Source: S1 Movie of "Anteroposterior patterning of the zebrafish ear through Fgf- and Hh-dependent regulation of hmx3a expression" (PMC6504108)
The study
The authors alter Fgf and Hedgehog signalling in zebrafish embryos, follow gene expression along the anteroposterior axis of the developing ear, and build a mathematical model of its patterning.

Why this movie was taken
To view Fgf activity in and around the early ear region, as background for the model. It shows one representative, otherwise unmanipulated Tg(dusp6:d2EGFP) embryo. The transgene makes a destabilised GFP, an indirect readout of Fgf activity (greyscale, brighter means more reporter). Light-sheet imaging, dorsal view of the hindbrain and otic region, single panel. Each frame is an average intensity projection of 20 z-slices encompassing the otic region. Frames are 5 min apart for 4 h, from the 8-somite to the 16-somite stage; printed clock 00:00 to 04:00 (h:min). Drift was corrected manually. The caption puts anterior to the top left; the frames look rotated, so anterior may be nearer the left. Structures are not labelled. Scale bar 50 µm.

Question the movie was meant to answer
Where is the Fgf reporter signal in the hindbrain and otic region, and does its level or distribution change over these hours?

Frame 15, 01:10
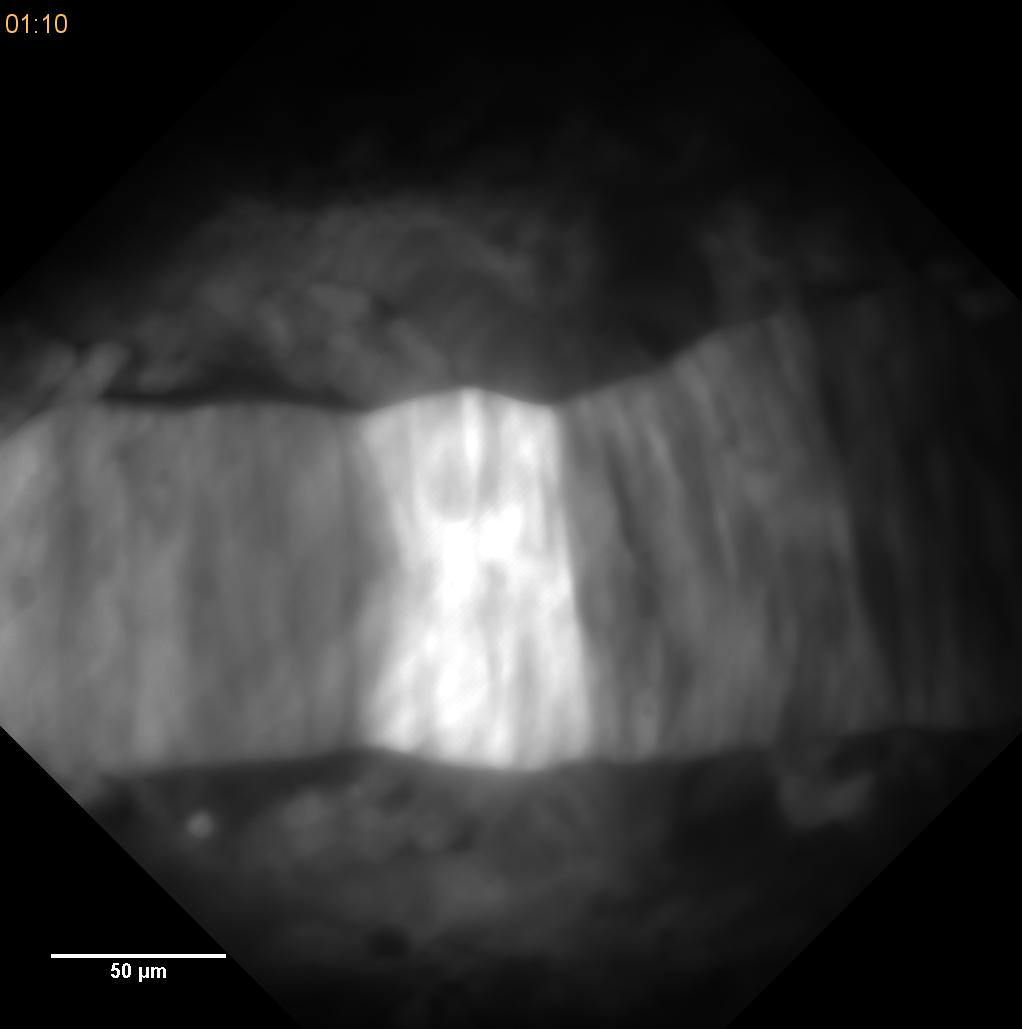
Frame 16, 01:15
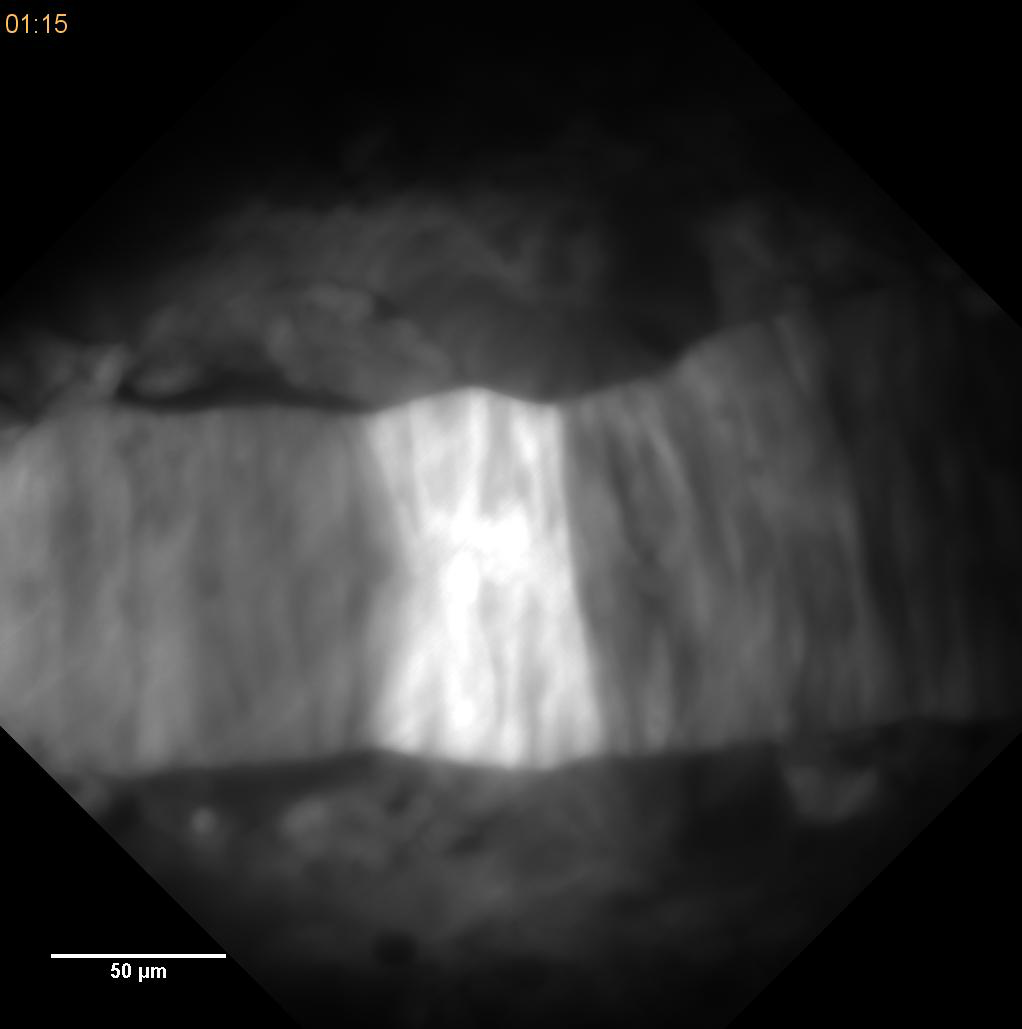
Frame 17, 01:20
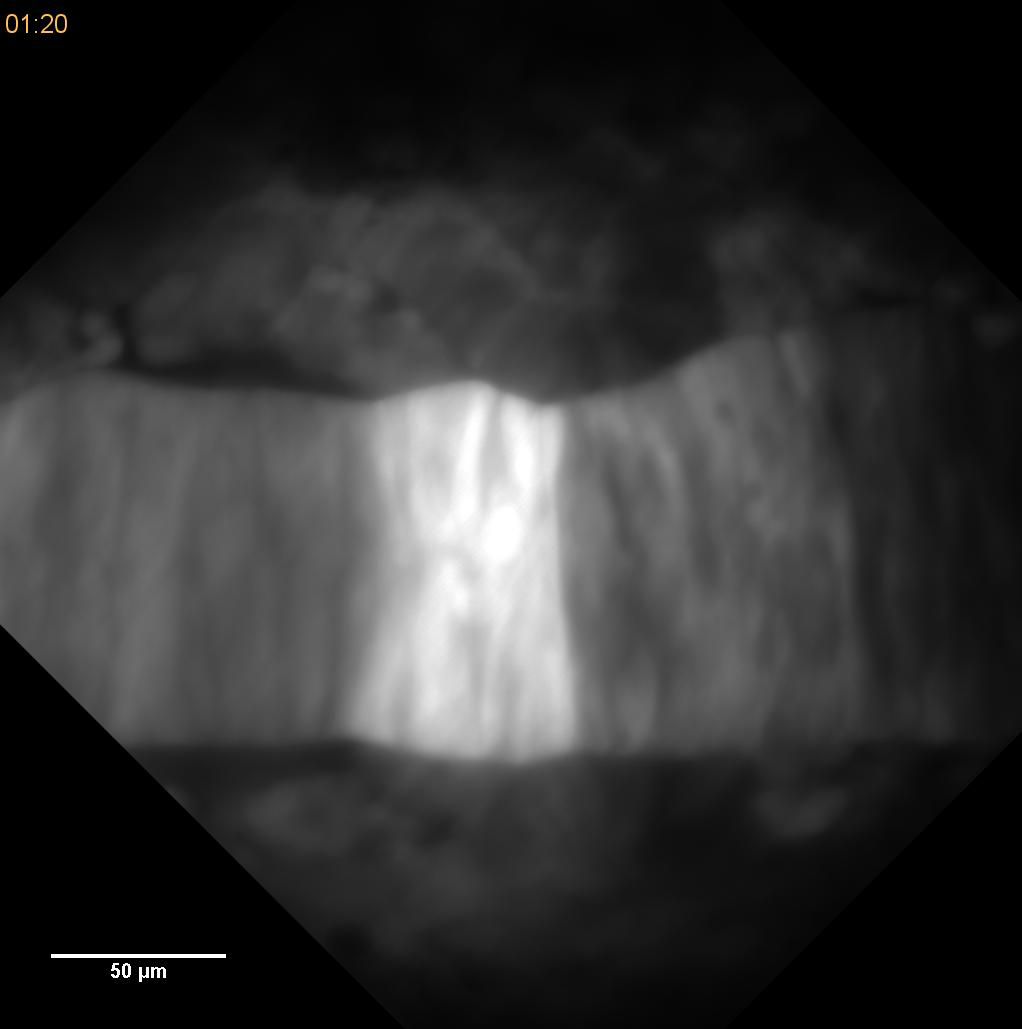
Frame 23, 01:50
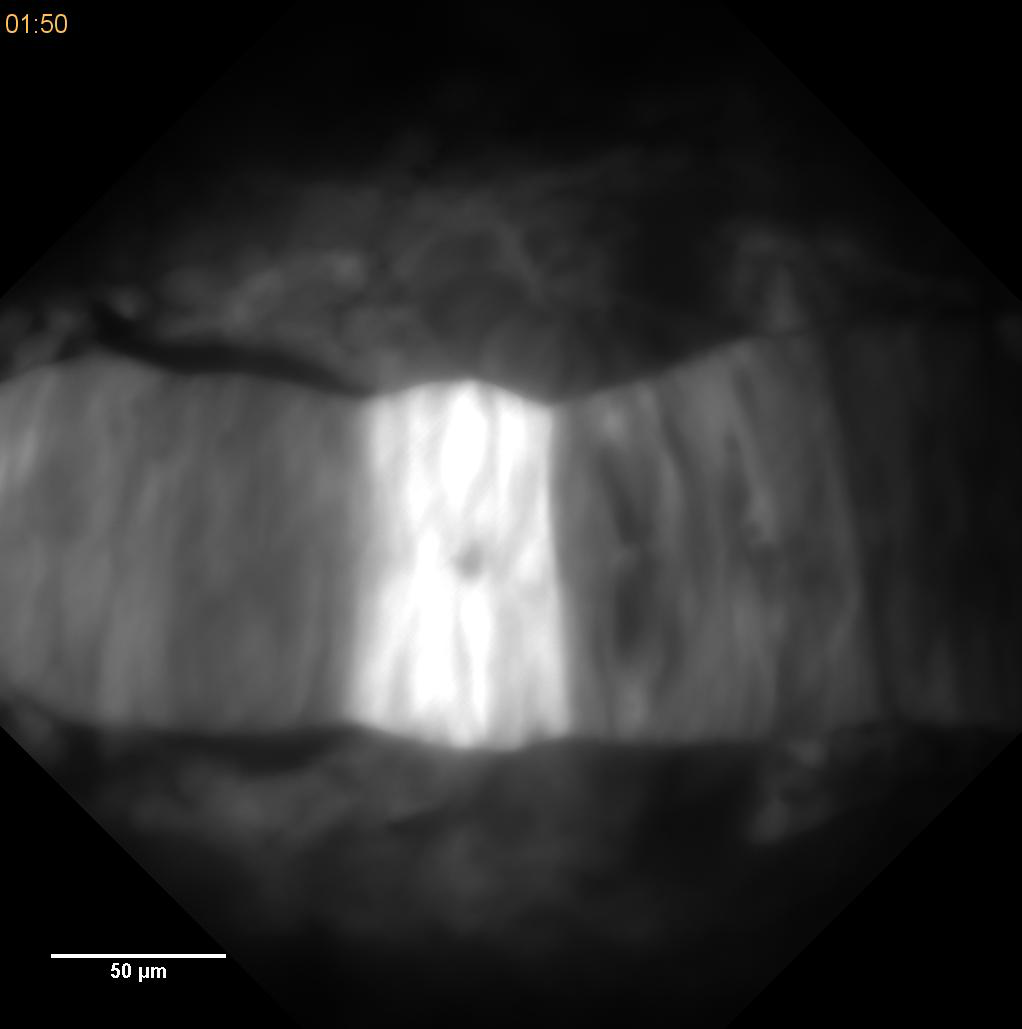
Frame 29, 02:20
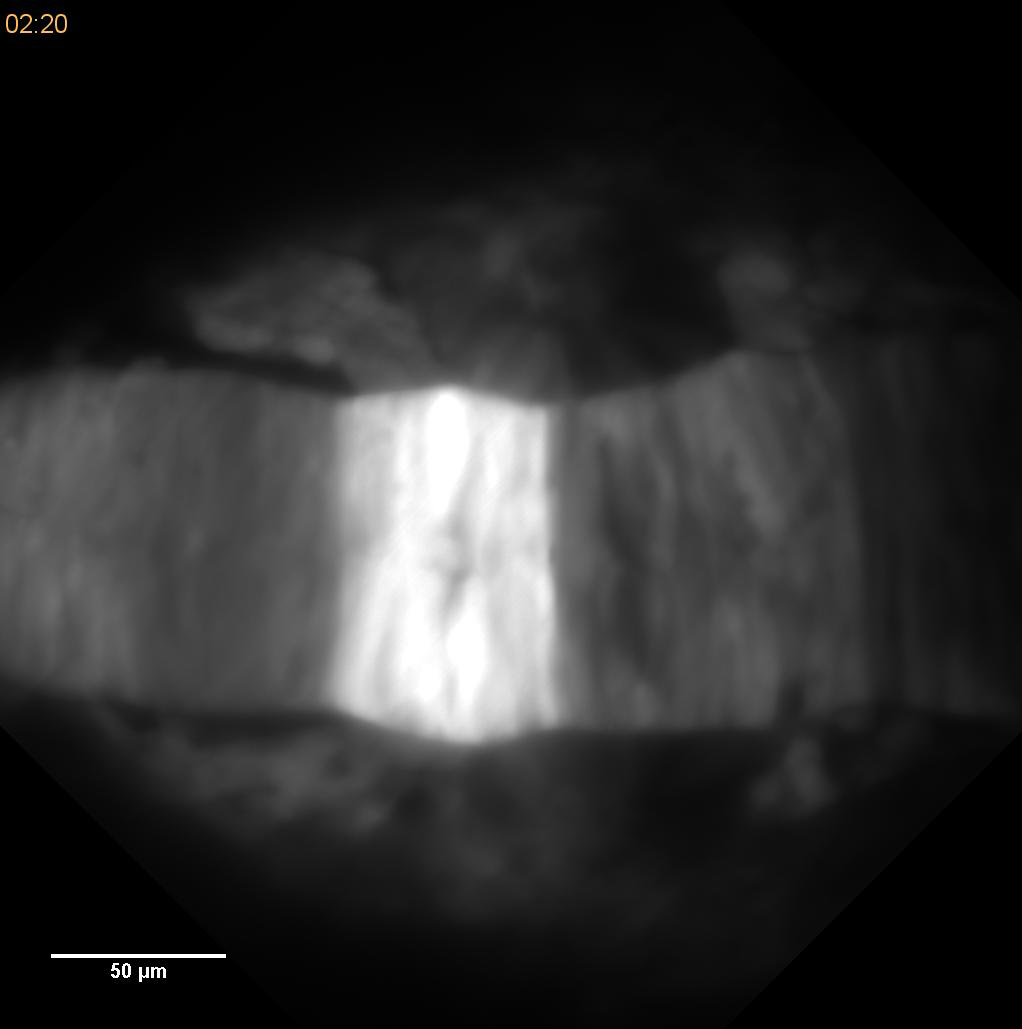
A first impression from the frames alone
Fgf response becomes an alternating high-low-high-low-high pattern across successive segments, not a smooth fall-off from r4. Seen: at 00:00 signal behind r4 declines fairly smoothly and r3 is only slightly dimmer than tissue ahead. By about 01:40-02:20 presumptive r3 and r5, the two nearest neighbours of the peak, are dimmer than the anterior domain and r6, which lie further away. The notes treat these fades one by one. Established: r4 is an Fgf source, and r3 and r5 share odd-segment identity, including egr2b (krox20). Inference: distance from r4 alone would not give a minimum next to the source, so odd segments may share lower competence, stronger feedback inhibition or lower dusp6 enhancer activity. A separate anterior source could explain the anterior domain, but not r6 exceeding r5. r6 converges on r5 late, so the pattern may be transient, and segment names are unconfirmed.

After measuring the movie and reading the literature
Fgf reporter dips before r4, barely behind
In the one fish embryo filmed, the Fgf reporter became steadily lower in the segment in front of the brightest hindbrain segment than in tissue further forward, but the matching dip behind it was too small, patchy and brief to establish an alternating segment pattern.

The first reader proposed that the Fgf reporter becomes high-low-high-low-high from r2 to r6. The tests that would decide this (second embryo, egr2b marker, reference fluorophore, ERK sensor, single slices) cannot be run on this movie. In the pixels, the front half holds and the back half does not stand securely.

In front of r4, presumptive r3 is dimmer than tissue further forward in 46 of 49 frames and 1047 of 1127 row-strip measurements, with fixed windows. The ratio is close to 1 in the first six frames, 1.13 at frame 20 and 1.60 at the end. Other windows give 1.22 at frame 1, so when it begins is unsure; that it grows is not in doubt in this embryo. Glare from r4 would fill such a dip (inference).

Behind r4 the result depends on windows: r6 exceeds r5 in 18 or 23 of 49 frames with narrow windows and in 0 of 49 with whole-segment windows; 19 of 32 strips agree in frames 22-34, and the pooled ratio is 1.02, interval 0.94-1.11. The low point varies across the width and contains dark, cell-sized patches. Against my caution, the width-median slope is positive in 28 of 49 frames, so a shallow, transient bump is plausible. The clearer change is a steeper drop just behind r4, 1.36 to 1.99 fold.

S13 Fig, from this same embryo, already plots a plateau with a shallow minimum and bump behind r4, without comment in the passages read. It does not plot r3 or r2. The model concerns the otic gradient.

Ordinary explanations exist. The reporter is strong at MHB and r4 and Fgf sources lie at both, so a low zone between them could arise without special r3 biology. Behind r4, the nearest paper shows dusp6 expanding into r5 in hnf1ba mutants, so a low reporter need not mean low Fgf signalling. Chick FGF3 occupies even segments at 16 somites. A multiome study reports no extensive odd/even character in early zebrafish hindbrain.

I favour segment-specific reporter levels without an odd/even rule (about 60%) over odd-identity alternation (about 12%). Cause is untested. What is left as new is a time course of the r3 dip in one embryo.

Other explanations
1. True odd/even alternation from odd-segment identity. For: front dip; r6/r5 mean up to 1.08 at frames 25-28; positive slope in 28 of 49 frames. Against: 0 of 49 frames with whole-segment windows, 19 of 32 strips, pooled interval includes 1. About 12%.

2. Weakly labelled cell streaks or a midline gap make the back dip. For: dark patches, low point at different depths by thirds. Against: some rise in all thirds, frames 24-29. About 50% as a contributor to the r5 dip; says nothing of r3, and is compatible with the best explanation.

3. Even-segment Fgf ligand. For: chick FGF3 is in all even segments at 16 somites after r5 loss; Zbtb16-mutant zebrafish keep fgf3 at r4 and intermediate r6, low r5, at 24 hpf. Against: other species, or mutant and later. About 10%.

4. Optics: depth, tilt, illumination fall-off, 20-slice averaging. For: no reference fluorophore. Against for r3: r4 glare would fill the dip, not make it (inference), and the dip holds in each third (45-48 of 49 frames). About 10% for r3, 30% as contributor at r5/r6.

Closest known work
Nearest: PMC6020313 (opened, passages; figures not seen): zebrafish dusp6 is an r4 gene, lost on Fgf inhibition, whose domain expands into r5 in hnf1ba mutants. Same: low dusp6 output next to r4. Differs: fixed mRNA, no r3 dip or time course in the passages read.

PMC1904198 (opened, passages): same reporter, strong at MHB and r4 at early somite stages. Differs: no segment profile in the passages read.

PMC2656489 (opened, passages): chick FGF3 in r4-r6 with weak r2 at 8 somites, then all even segments at 16. Differs: chick, ligand rather than response.

PMC2794271 (opened, passages): chick MKP3 (dusp6) as ERK-dependent readout. Differs: no alternation in the passages read.

PMC10508701 (opened, passages): etv5b first rhombomere-specific; fgf3 in r4/r6/r7 over r5 in mutants. Differs: later, mutant.

PMC10662952 (opened, passages): Fgf sources at MHB then r4; abstract reports no extensive odd/even molecular character in the early hindbrain.

PMC3792346 (opened, passages): Fgf level sets krox20 initiation and r3+r5 size. Its Sprouty 4 reference (Labalette 2011) was not opened.

Left as new: only a measured time course, in one embryo, of the reporter in presumptive r3 falling relative to tissue further forward.

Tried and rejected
Corrected from my first version: I had said the r3 dip was 1.24 fold or more at every time including frame 1. That used peak over minimum, which is biased; fixed windows give about 1.0 in frames 1-6 with one anchor and 1.13-1.22 with the other. The safe claim is a dip that grows.

Rejected: a forward jump of the r2/r3 border near frame 42 (my edge fit); saturation as the cause (confined to r4). Five window pairs, thirds, strips and block bootstrap gave no robust r6>r5. The same strip approach recovers the visible r3 dip (1047 of 1127), so it can detect one.

Unsettled: whether the step 80-90 µm behind r4 is the r6/r7 border, as assumed.

